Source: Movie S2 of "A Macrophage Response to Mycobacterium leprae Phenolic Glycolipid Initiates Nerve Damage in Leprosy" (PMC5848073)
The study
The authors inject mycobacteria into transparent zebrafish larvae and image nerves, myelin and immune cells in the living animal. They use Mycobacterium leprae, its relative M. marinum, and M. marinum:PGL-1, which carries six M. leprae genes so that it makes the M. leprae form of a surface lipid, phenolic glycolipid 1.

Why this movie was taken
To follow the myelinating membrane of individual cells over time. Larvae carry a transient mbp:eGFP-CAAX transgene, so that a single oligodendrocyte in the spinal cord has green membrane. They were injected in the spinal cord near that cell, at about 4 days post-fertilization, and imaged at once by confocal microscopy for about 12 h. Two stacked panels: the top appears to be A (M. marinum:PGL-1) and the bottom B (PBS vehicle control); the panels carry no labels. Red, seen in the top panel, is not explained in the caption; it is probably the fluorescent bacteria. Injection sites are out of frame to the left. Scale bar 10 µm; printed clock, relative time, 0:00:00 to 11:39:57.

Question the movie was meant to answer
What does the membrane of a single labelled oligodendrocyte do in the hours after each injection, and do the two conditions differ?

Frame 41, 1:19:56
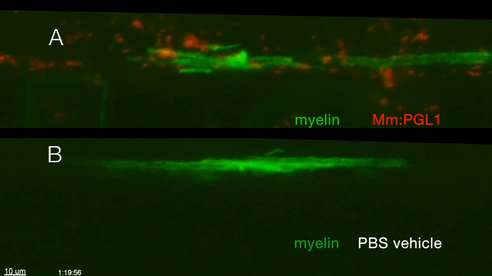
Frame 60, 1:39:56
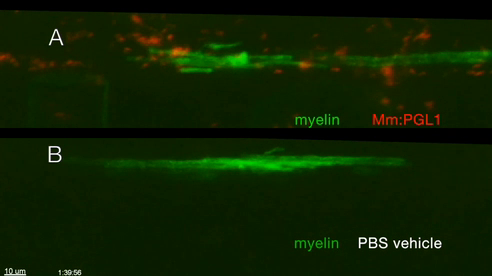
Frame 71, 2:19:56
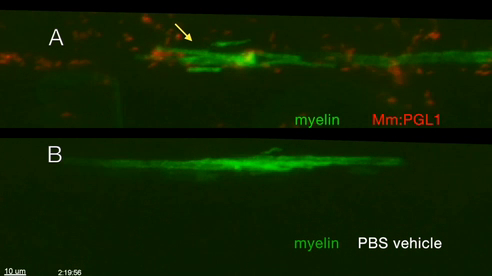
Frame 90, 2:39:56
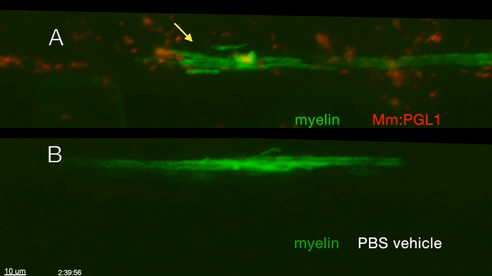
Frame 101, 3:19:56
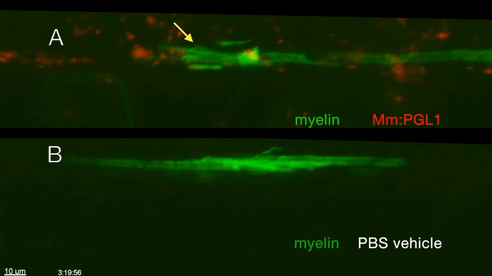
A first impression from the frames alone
Each deforming stretch had an earlier, brief bacterial visit (possible hit-and-run). Seen: a cluster lies on the near bundle around 1:39:56, and the mound rises near there at about 3:19-3:39. Bacteria sit on the block from 2:19 to 3:19; a hollow beside its spike is visible at 3:39 and a domed lobe by 7:19. An elongated cluster is at the bundle's far end at 3:39, and membrane between the block and that end bows by 4:39, then closes into a rounded profile by 7:39. The clusters have gone before the clearest changes. Inference: a passing infected phagocyte may start local damage that matures 1-4 h later. Clusters visit much of the cell, so coincidence is a serious alternative, and the upper flanking sheath survived a close visit at 1:19.

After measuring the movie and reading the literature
Passing bacteria do not predict myelin bulges
In one infected fish, two of the three places where a myelin-making cell later changed shape had earlier been touched by a passing clump of bacteria, but clumps touched much of the cell, including parts that did not bulge, so the match is no better than chance.

The first reader proposed that each deforming stretch of one oligodendrocyte in an M. marinum:PGL-1 larva had been briefly visited by bacteria, and that the visit may start damage that matures later. The order holds at 2 of 3 sites in one cell, and the test that matters, enrichment of visits at bulge sites, is negative. The decisive experiment, labelled macrophages in many cells, cannot be done with this movie.

After registration to the drifting cell, a large cluster touched the future mound at 80-100 min; the mound's edge rose from about 200-220 min. Another lay on the bright block at 140-200 min. The notch beside the block's spike was deepest afterwards and a dome filled after 400 min. Yet the notch had already been deepening, from 0.44 to 0.28 after correction for colour bleed, and the spike was there from the first frame. Smaller red objects were close to both sites from the start, so neither site has a clean unvisited baseline.

The third site fails. The elongated cluster at 220 min lay about 15 µm from the later lobe, and no large cluster came closer than 5.6 µm, although fainter, smaller red touched the lobe's near edge at low threshold. Both tips were visited repeatedly and made no bulge. Small specks stayed near mound and lobe while they grew, so the bacteria had not simply gone.

Visits were common: 42-78% of the bundle by threshold. Shifting the three sites along the bundle matched the observed two visited sites in 47-95% of shifts across the tests. In 10-px bins, 5 of 12 visited and 2 of 3 unvisited bins deformed at one threshold, 4 of 9 and 3 of 6 at a stricter one. Mean deformation was slightly higher in visited bins only at the stricter threshold. This cannot exclude a weak effect.

What is seen is position and order in projection. Cause, mechanism and the presence of phagocytes are untested. The PBS cell has neither bacteria nor bulges, so it does not discriminate; Movies S1 and S6-S8 lack single labelled cells.

The paper reports the three protrusions and argues for infected macrophages that patrol, stall and damage myelin by prolonged contact; I found no visit-by-position analysis in the text or figures opened. Mouse work links myelin out-foldings with macrophages, and zebrafish myelin can swell within 1-2 h of an induced insult without infection. The likeliest reading is known damage in a heavily visited cell, with a chance match to passing clusters.

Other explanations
1. Local hit-and-run by a passing infected phagocyte: about 6%. For: mound and block order (2 of 3 sites). Against: lobe misses, no enrichment in any of the shift or bin tests, visited tips without bulges, notch deepening before the visit.
2. Part of the 85%: sustained nearby bacteria or phagocytes, the paper's own view. For: a cluster stays on the near tip about 7-8 µm from the mound until 180 min, specks stay near mound and lobe; paper text. Against: during doming of the block (after 400 min) the nearest detected red is 8.6 µm or more away.
3. Part of the 85%: whole-cell injury, with bulges where sheaths are weak. For: three sites change within hours and both ends shorten. Against: the short lower sheath changes little, shape score 0.01-0.11 up to 360 min and 0.09 at 420 min, before 0.21 at 480 min.
4. Imaging artefact produces the bulges: about 4%. Green in A falls about 36% and red falls too, while B does not fall, so late frames suffer from bleaching or focus; early hollow outlines grow in registered frames before the main loss. Bleed-through is measurable (slope 0.15) but does not remove the notch.
5. Unlabelled, uninfected macrophages cause them: about 5%, cannot be assessed in this movie.

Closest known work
PMC5848073 (opened), nearest: the same movie and three protrusions, macrophage-dependent damage; it argues for prolonged contact and does not analyse brief visits. PMC5116090 (opened in passages): in EAE, 83.7% of 43 myelin out-foldings were apposed to blood-derived macrophages against 34.9% of unaltered myelin opposite; same association, but that count is a fixed snapshot without infection. PMC7618902 (opened in passages): zebrafish myelin swelling within 1-2 h of an induced insult; swellings can resolve; no infection. PMC8173112 (abstract opening only): lysolecithin damage in larval zebrafish cord. Left as new: only the position-by-position test in this one cell, and it is negative. Searches were limited.

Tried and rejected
Drift as a false match: removed by registration. Bulges as pure focus loss: rejected for early stages. Notch as red-to-green bleed: corrected, remains. Spike as an effect of the visit: rejected, present from frame 1. First deformation map: unreliable near x 190-215 because of arrows and the flank sheath; repeated on the main bundle. Movies S6-S8 as replicates: not measurable.

